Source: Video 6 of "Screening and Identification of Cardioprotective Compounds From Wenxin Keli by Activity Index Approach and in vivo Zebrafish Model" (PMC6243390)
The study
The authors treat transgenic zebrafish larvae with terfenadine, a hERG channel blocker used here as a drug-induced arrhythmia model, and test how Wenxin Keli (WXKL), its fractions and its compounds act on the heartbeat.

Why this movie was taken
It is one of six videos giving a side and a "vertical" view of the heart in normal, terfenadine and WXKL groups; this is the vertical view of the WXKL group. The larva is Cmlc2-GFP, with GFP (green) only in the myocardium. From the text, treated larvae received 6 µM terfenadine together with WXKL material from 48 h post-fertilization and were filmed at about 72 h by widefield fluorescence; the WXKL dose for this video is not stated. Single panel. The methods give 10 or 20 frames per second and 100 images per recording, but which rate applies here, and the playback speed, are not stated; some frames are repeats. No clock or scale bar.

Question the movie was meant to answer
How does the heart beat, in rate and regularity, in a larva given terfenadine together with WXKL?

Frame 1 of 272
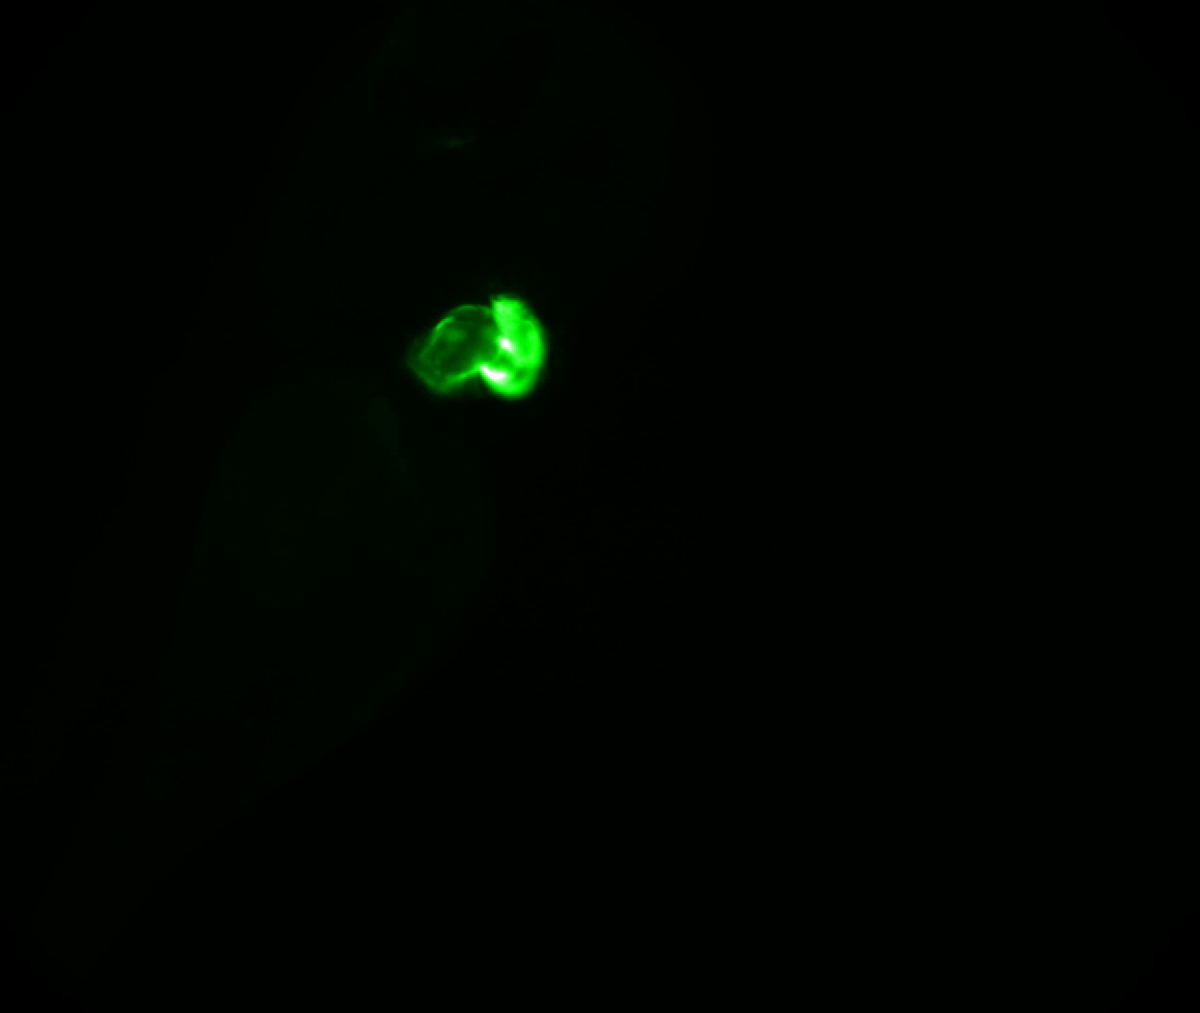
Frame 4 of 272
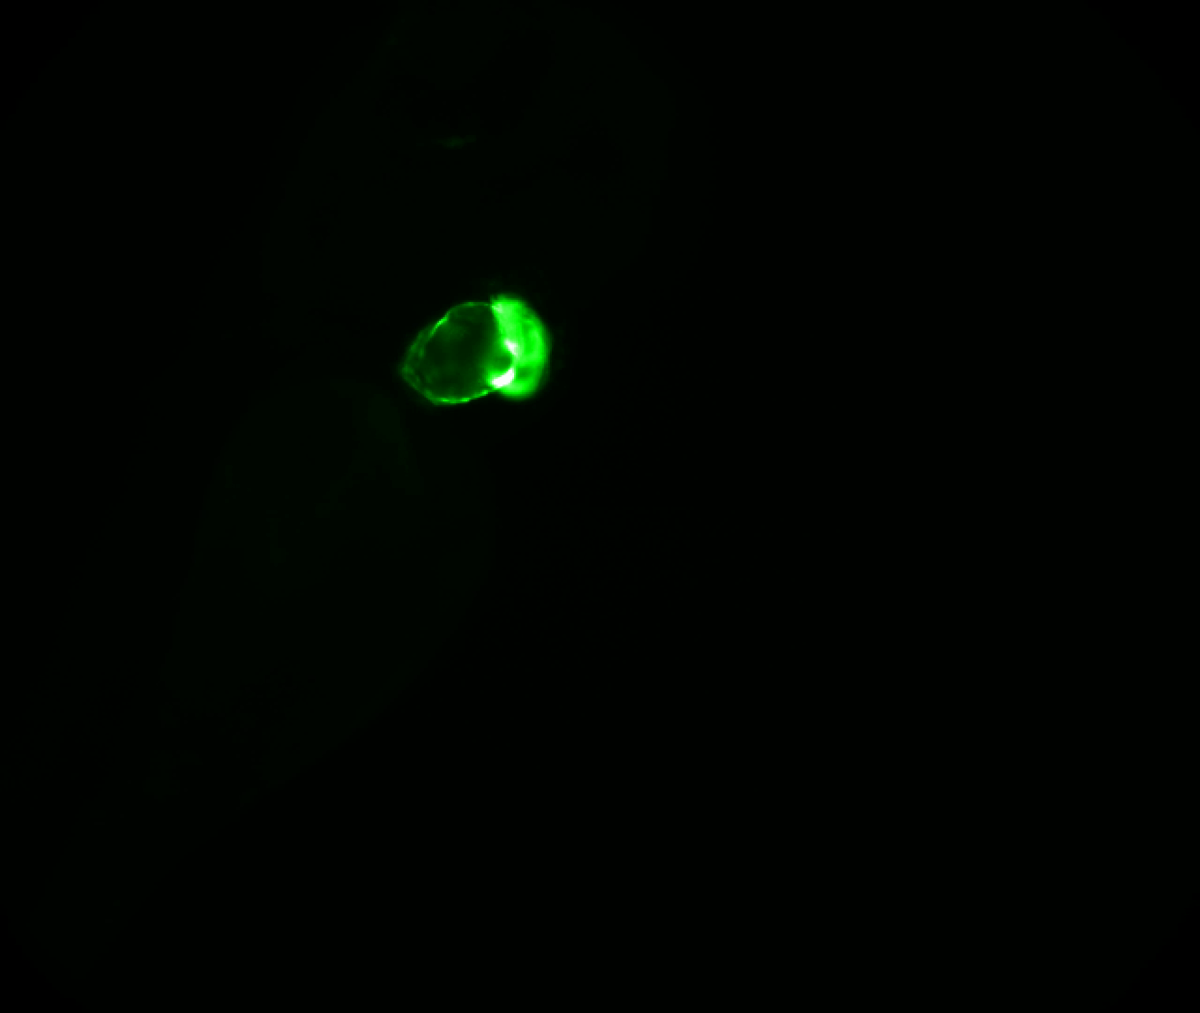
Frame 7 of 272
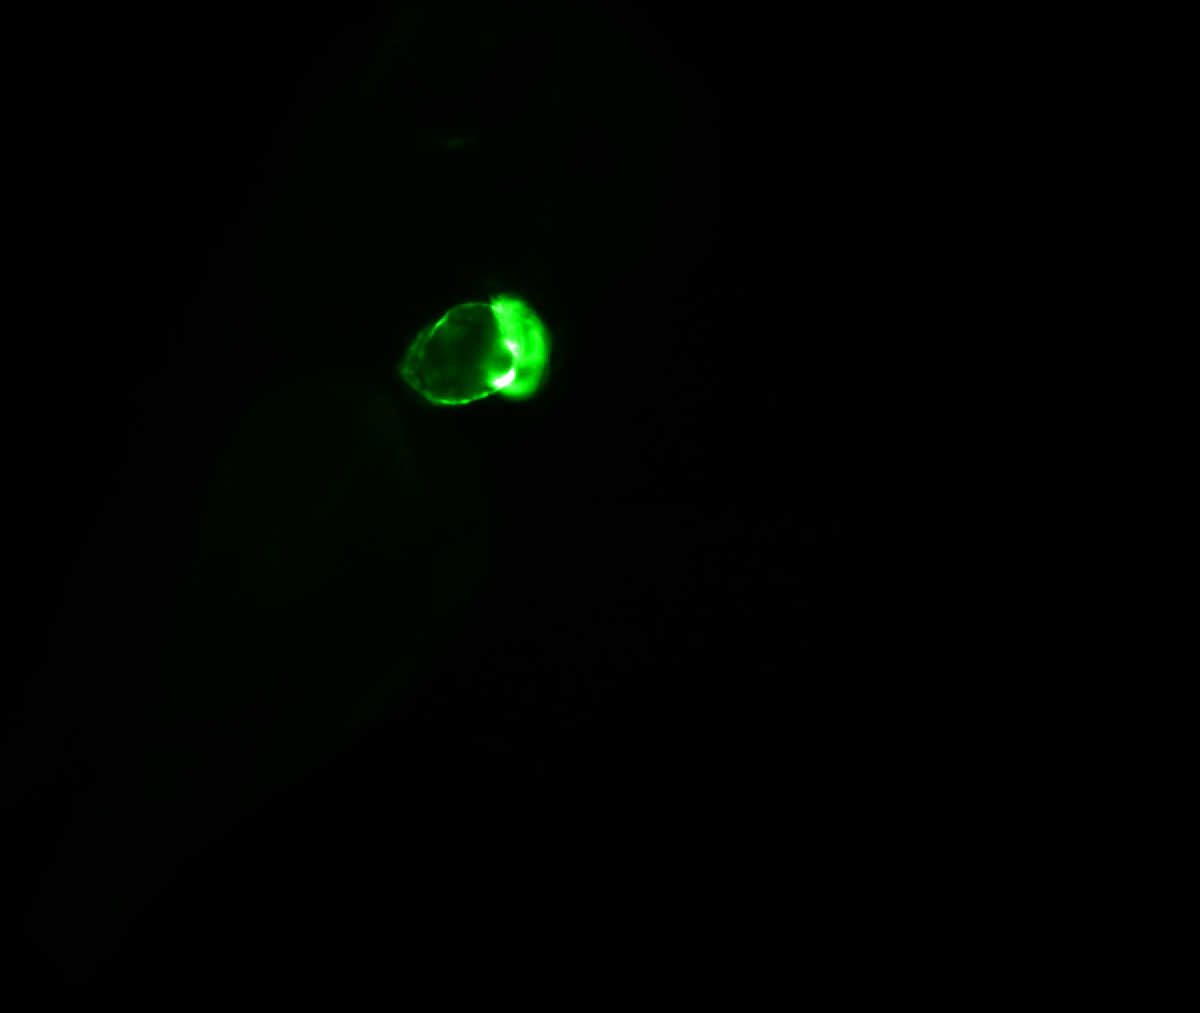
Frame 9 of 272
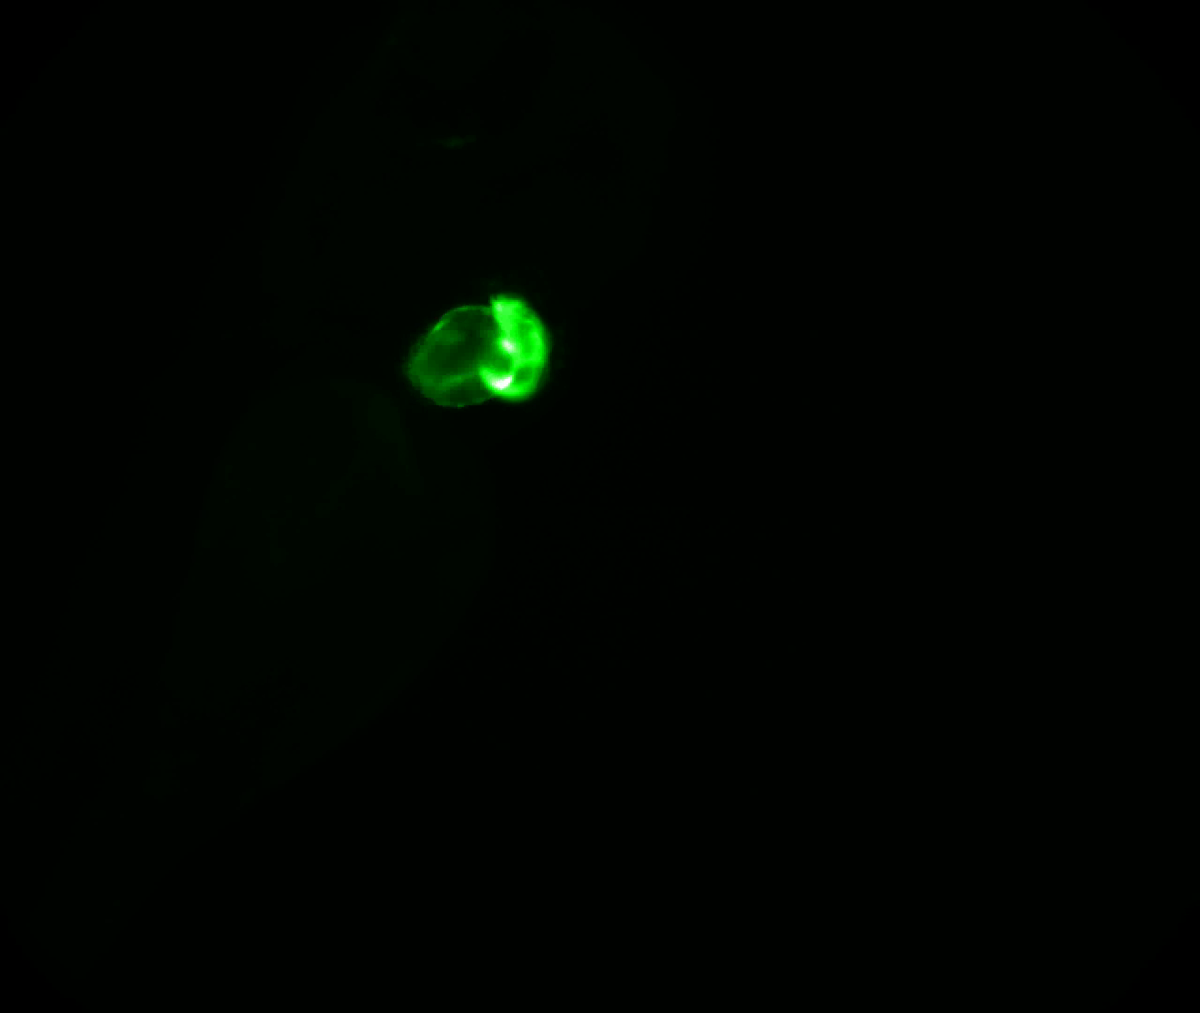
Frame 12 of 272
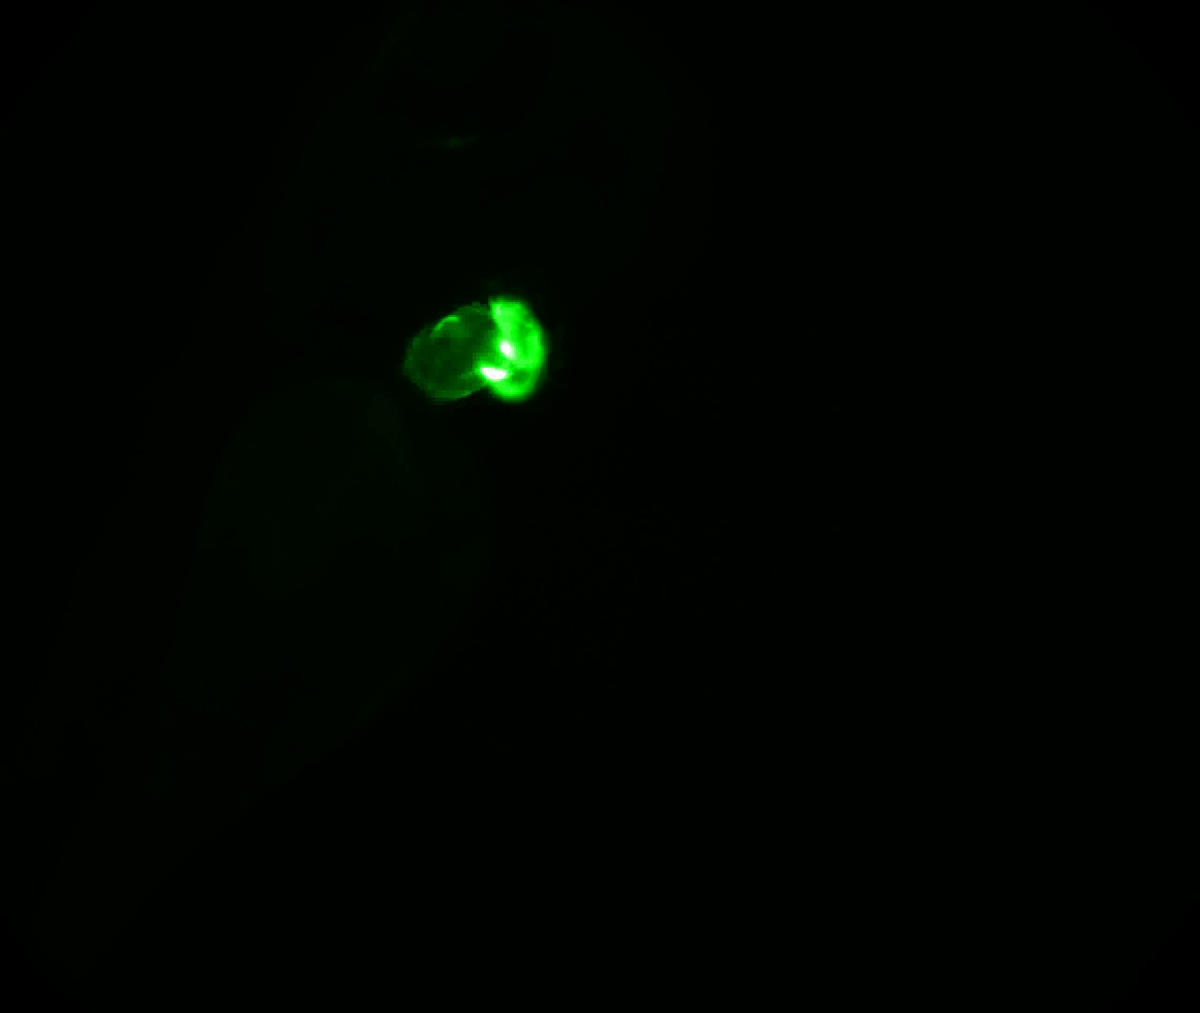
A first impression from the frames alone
One ventricular rate ceiling could explain both WXKL hearts. Earlier measurements in the summary put this ventricle at about 69 per minute under an atrium at about 138, and the other WXKL heart at about 79 per minute one-to-one, if both were filmed at 10 images per second. Inference: both ventricles may share a slow recovery limit. A fast atrium exceeds it and is followed two-to-one, while a slow atrium stays below it and is followed one-to-one. A one-to-one rhythm under WXKL could then come from a slower pacemaker rather than relief of the ventricular hERG block, so heart rate alone would misjudge protection. Two larvae with unknown doses make this only a hypothesis.

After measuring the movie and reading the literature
One, probably both treated hearts skip alternate beats
In one of two example movies of fish given a rhythm-disturbing drug plus a herbal remedy, and probably in the other, the lower heart chamber follows only every second beat of the upper chamber, so the proposed contrast between a half-rate heart and a normally conducting one is probably not there.

The idea was that one slow ventricular limit explains two rhythms under Wenxin Keli (WXKL): a fast atrium followed two-to-one in Video 6 and a slow atrium followed one-to-one in Video 5. The decisive tests, pacing and action potential recording, cannot be done on these movies, so the mechanism is untested.

The rates hold in part. With repeats removed, the Video 6 atrium beats 23.1 and the ventricle 11.5 times per 100 images, clearly two-to-one. The Video 5 ventricle beats 13.1 times. At 10 images per second these are 138, 69 and 79 per minute. That rate fits: it puts the controls at 156 and 169 against the paper's "about 180".

The one-to-one claim for Video 5 does not hold up well. The right edge of its dim atrium pulls in a second time in 13 of 13 ventricular cycles. At that moment the ventricular right edge moves the opposite way in 13 of 13, the atrial edge inward in 12 of 13. I infer a second atrial beat, about 75% likely. Several results count against it: the doubling is weak on the upper-left outline, the whole heart also shifts downward, the atrial left edge does not close in sideways, and the events were selected from the same edge, so part of the result is circular. In Video 6 the ventricular edge also carries the atrial rhythm, so passive dragging does occur.

So one WXKL heart is in two-to-one block and the other probably is. If so, the ventricular rates are similar because the atrial rates are, and the case of a slow pacemaker followed one-to-one disappears. The Video 6 atrium is 11-18% below the two controls; Video 5 lies within their range only if its second dip is a beat. The terfenadine-alone atria are slower: 12 dips in 99 images, grouped, in Video 3, and about 10 per 100, less securely, in Video 4.

A ventricular recovery limit remains the ordinary explanation of such block and is in print: terfenadine prolongs the ventricular action potential and the ventricle answers every second beat. These two hearts cannot show that the limit is shared or that WXKL leaves it unchanged.

The paper counts ventricular beats only, mentions block only with terfenadine, and says WXKL stabilized rhythm. What is left as new is a lead: two-to-one block may persist in its two WXKL example larvae, so ventricular rate alone may misjudge protection. Scoring both chambers in all larvae, at a higher frame rate, would settle it.

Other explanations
1. First reader's model: slow Video 5 atrium followed 1:1 below a shared ceiling. Needs no second atrial beat. About 15%; even then two hearts could not show that the limit is shared.
2. Video 5 second dip is passive movement of the atrium by the ventricle or by whole-heart shift. This is the main doubt about the dip, about 25%, and is what rival 1 would require. For: shared downward motion and weak doubling on the upper-left outline. Against: right edges of the two chambers move in opposite directions.
3. Different acquisition rates. 20/s would put controls at 311-338/min against the stated ~180 and the Video 6 atrium at 277/min, above control; so 10/s is likely, though not stated per video. About 10% for a mismatch. Ratios within a heart are unaffected.
4. Repeated frames or codec refresh. Does not explain the ratios in Video 6: one sample per image, chambers differ in the same frames.

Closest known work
Nearest, opened in part: PMC5090966. Terfenadine in Tg(myl7:GFP) larvae with atrial and ventricular M-mode; prolongation beyond a threshold makes the ventricle contract only after every other atrial contraction. Same: drug, reporter type, readout, mechanism. Differs: miR-19b knockdown, no WXKL.
PMC7844309 (review, opened in part): hERG blockers give bradycardia and 2:1 block; reports Arnaout 2007, where terfenadine prolonged the action potential and paced embryonic hearts answered every other stimulus, and Peal 2011, where two compounds suppressed 2:1 block in breakdance and shortened the action potential. Originals not read. This is the recovery limit already in print.
PMC8779270 (review, opened in part): breakdance 2:1 block and long action potential.
PMC10531093 (abstract only): separate atrial and ventricular rates in drug-treated zebrafish.
Left as new: only the possible persistence of 2:1 block in the WXKL example larvae; not found in checks.

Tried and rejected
Counting every changed frame as an image (127-132 in most movies; partly codec refresh). PCA alone for Video 5, since 26.3 could be only a harmonic; edge rays, difference images and optical flow were added. Bright-area threshold for the Video 5 ventricle: saturated, uninformative. Dip finder on the drifting Video 4 atrium missed beats. Controls as a second-harmonic null: under 4 images per beat. The crop in a check missed the heart.

